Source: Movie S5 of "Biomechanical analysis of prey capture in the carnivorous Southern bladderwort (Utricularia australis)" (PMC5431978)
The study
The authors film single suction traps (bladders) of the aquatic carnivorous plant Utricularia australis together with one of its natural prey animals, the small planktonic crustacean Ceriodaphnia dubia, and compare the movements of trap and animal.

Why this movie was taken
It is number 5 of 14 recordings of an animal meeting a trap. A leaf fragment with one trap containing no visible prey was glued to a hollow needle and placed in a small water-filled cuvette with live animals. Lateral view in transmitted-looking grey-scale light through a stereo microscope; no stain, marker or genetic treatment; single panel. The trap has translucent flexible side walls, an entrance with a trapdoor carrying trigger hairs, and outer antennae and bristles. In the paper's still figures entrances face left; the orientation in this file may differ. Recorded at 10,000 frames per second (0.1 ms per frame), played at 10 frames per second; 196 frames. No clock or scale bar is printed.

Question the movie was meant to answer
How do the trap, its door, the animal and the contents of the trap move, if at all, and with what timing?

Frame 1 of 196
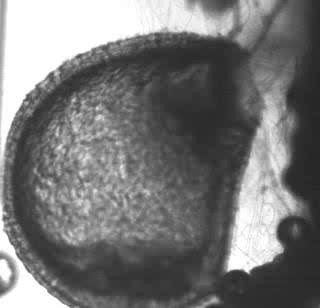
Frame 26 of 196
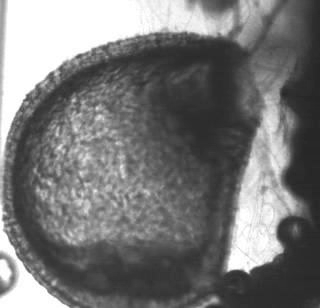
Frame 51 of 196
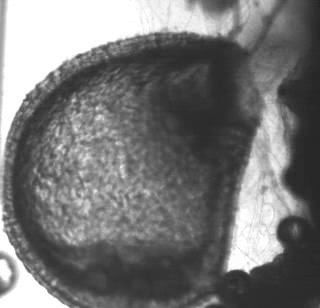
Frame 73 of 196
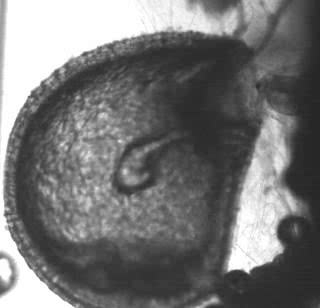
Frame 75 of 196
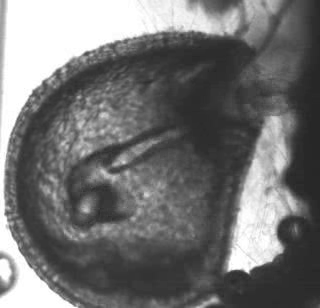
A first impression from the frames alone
A trap that probably already held a large gas bubble still fires, swallows prey and keeps the bubble. Frames: before firing a smooth dark band lines the rim. After firing the same kind of band lies well inside the rim as one closed, smooth contour, and side-wall cells are visible on both sides of it. Strongly dark-edged jets cross the region during inflow. Established: Utricularia suction uses elastic energy stored in the walls, and traps handled in air can aspirate air. Inference: gas was present before firing, and water cut into it and displaced it. Gas is compressible, so it would store part of the underpressure, remove liquid inertia inside the lumen and let the jet fly freely. Inflow and prey handling could then differ from a water-filled trap. The bubble's projected outline shrinks strongly, so the gas must have become deeper along the line of sight as the side walls recoiled, been compressed, or both.

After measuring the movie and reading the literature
An air-filled bladderwort trap still catches prey
A bladderwort trap already full of air fires and swallows a water flea, leaving the air as a bubble with a smaller outline; the paper's authors already report that such air-filled traps work.

First, what could not be tested: gas thickness and volume, where the gas came from, and whether it changes capture. A second view or the same trap with and without gas would be needed.

Bladderwort traps pump water out, bend their side walls and release that energy when the door opens. The first reader proposed that this trap was already full of gas. That core is right. Before firing a smooth dark band about 21 px wide lies just inside the rim; afterwards an equally dark band lies far inside it, with wall cells visible outside. In between, liquid enters at frame 71 as a jet with two dark edges, reaches the rear wall by about frame 77 and pulses until about frame 92. The band moves up to 48 px while the top rim moves about 8 px.

The pattern holds in both traps that the authors call air-filled, S5 and S7, and in neither of the two water-filled traps I opened, S4 and S6, viewed closely through inflow. Eleven movies were not opened. The rim band alone is not a reliable sign: it failed my threshold in S7 before firing. The jet is the stronger evidence.

The gas outline shrank by about 37%, but drawing errors and the unclear bottom and door side widen this to 20-45%; S7 gave 20-38%. The published maximum pressure difference, 16 kPa, allows about 16% compression. A small bubble in S4 lost about 14% of its volume. So thickening between recoiling side walls is the likely addition, but this is inference, and gas loss through the door is not excluded. After the main inflow, a boundary still moves away from the ventral wall until about frame 190.

None of the main finding is new. The abstract says almost completely air-filled traps still perform suction, the results name the jet in Movie S5, and the discussion says these traps reset and that the jets travel through air. Figures S4 and 3 plot prey speed and door phases for the two events but not the gas. Air uptake by traps fired in air was known before.

The proposed effects on suction are not supported: this event's peak prey speed, 2.5 m/s, lies inside the water-filled range of 1-3 m/s, while the other air-filled trap reached 4. What remains is modest: bubble size might serve as a pressure gauge, shown here for one bubble in one event.

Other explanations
1) Water-filled lumen, band only wall curvature: about 2%. For: rims darken in transmitted light; S6 has a thin dark rim line; S7 before firing gave 0 px on my band threshold, so the band alone is not diagnostic. Against: free-surface jets; the band moves up to 48 px while the top rim moves about 8; S4 rim has 0-3 px of such band. 2) Gas sucked in or formed during firing: below 1%. Against: the first inflow at frames 71-75 is already liquid bounded by gas; the entrance looks submerged. 3) Oil or digested-prey fluid instead of gas: below 1%. Against: edges look like the S4 air bubbles. 4) Shrinkage by compression alone: about 10%. Against: the 16 kPa limit and the S4 bubble; for: hand outlines leave only a few percent of margin at the low end. 5) Some gas lost through the door: about 15-20%. None is seen leaving, but the entrance is dark. 6) Gas stores part of the underpressure and changes prey handling: cannot tell. n=2 air-filled events; prey peaks 2.5 and 4 m/s, against 1 to 3 m/s in water-filled traps, so CE 05 lies within the water-filled range, which speaks against a simple rule.

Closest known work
Nearest: PMC5431978 (opened; the source): same movie, same conclusion; left over are only bubble-outline numbers. PMC4717191 (opened, passages): traps firing in air take in bubbles and a too large bubble can short-circuit deflation; suggests watching bubbles in traps as a non-invasive pressure measurement, but no such measurement in the passages read. PMC3103537 (opened, passages): accidental triggering during transfer usually aspirates a bubble; maximum pressure difference about 16 kPa; no prey capture with gas in the passages read. PMC5608911 (opened, word search for air and bubble: no match).

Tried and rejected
Jet-tip tracking failed because rim movement dominated. Automatic contour failed on the door side; hand polygons used instead. Horizontal rim profiles in S4 and S6 missed the rim; repeated radially, where the S6 number (25.5 and 17 px) is contaminated by dark background and only its picture is used. The S7 band test before firing gave 0 px although the paper and jet say air: the test is not sensitive in that dark lumen. First S7 polygon was loose; redrawn. My first check of S6 and S4 skipped most inflow frames; repeated densely. Not possible: thickness or gas volume in S5, gas origin, same-trap comparison with and without gas.

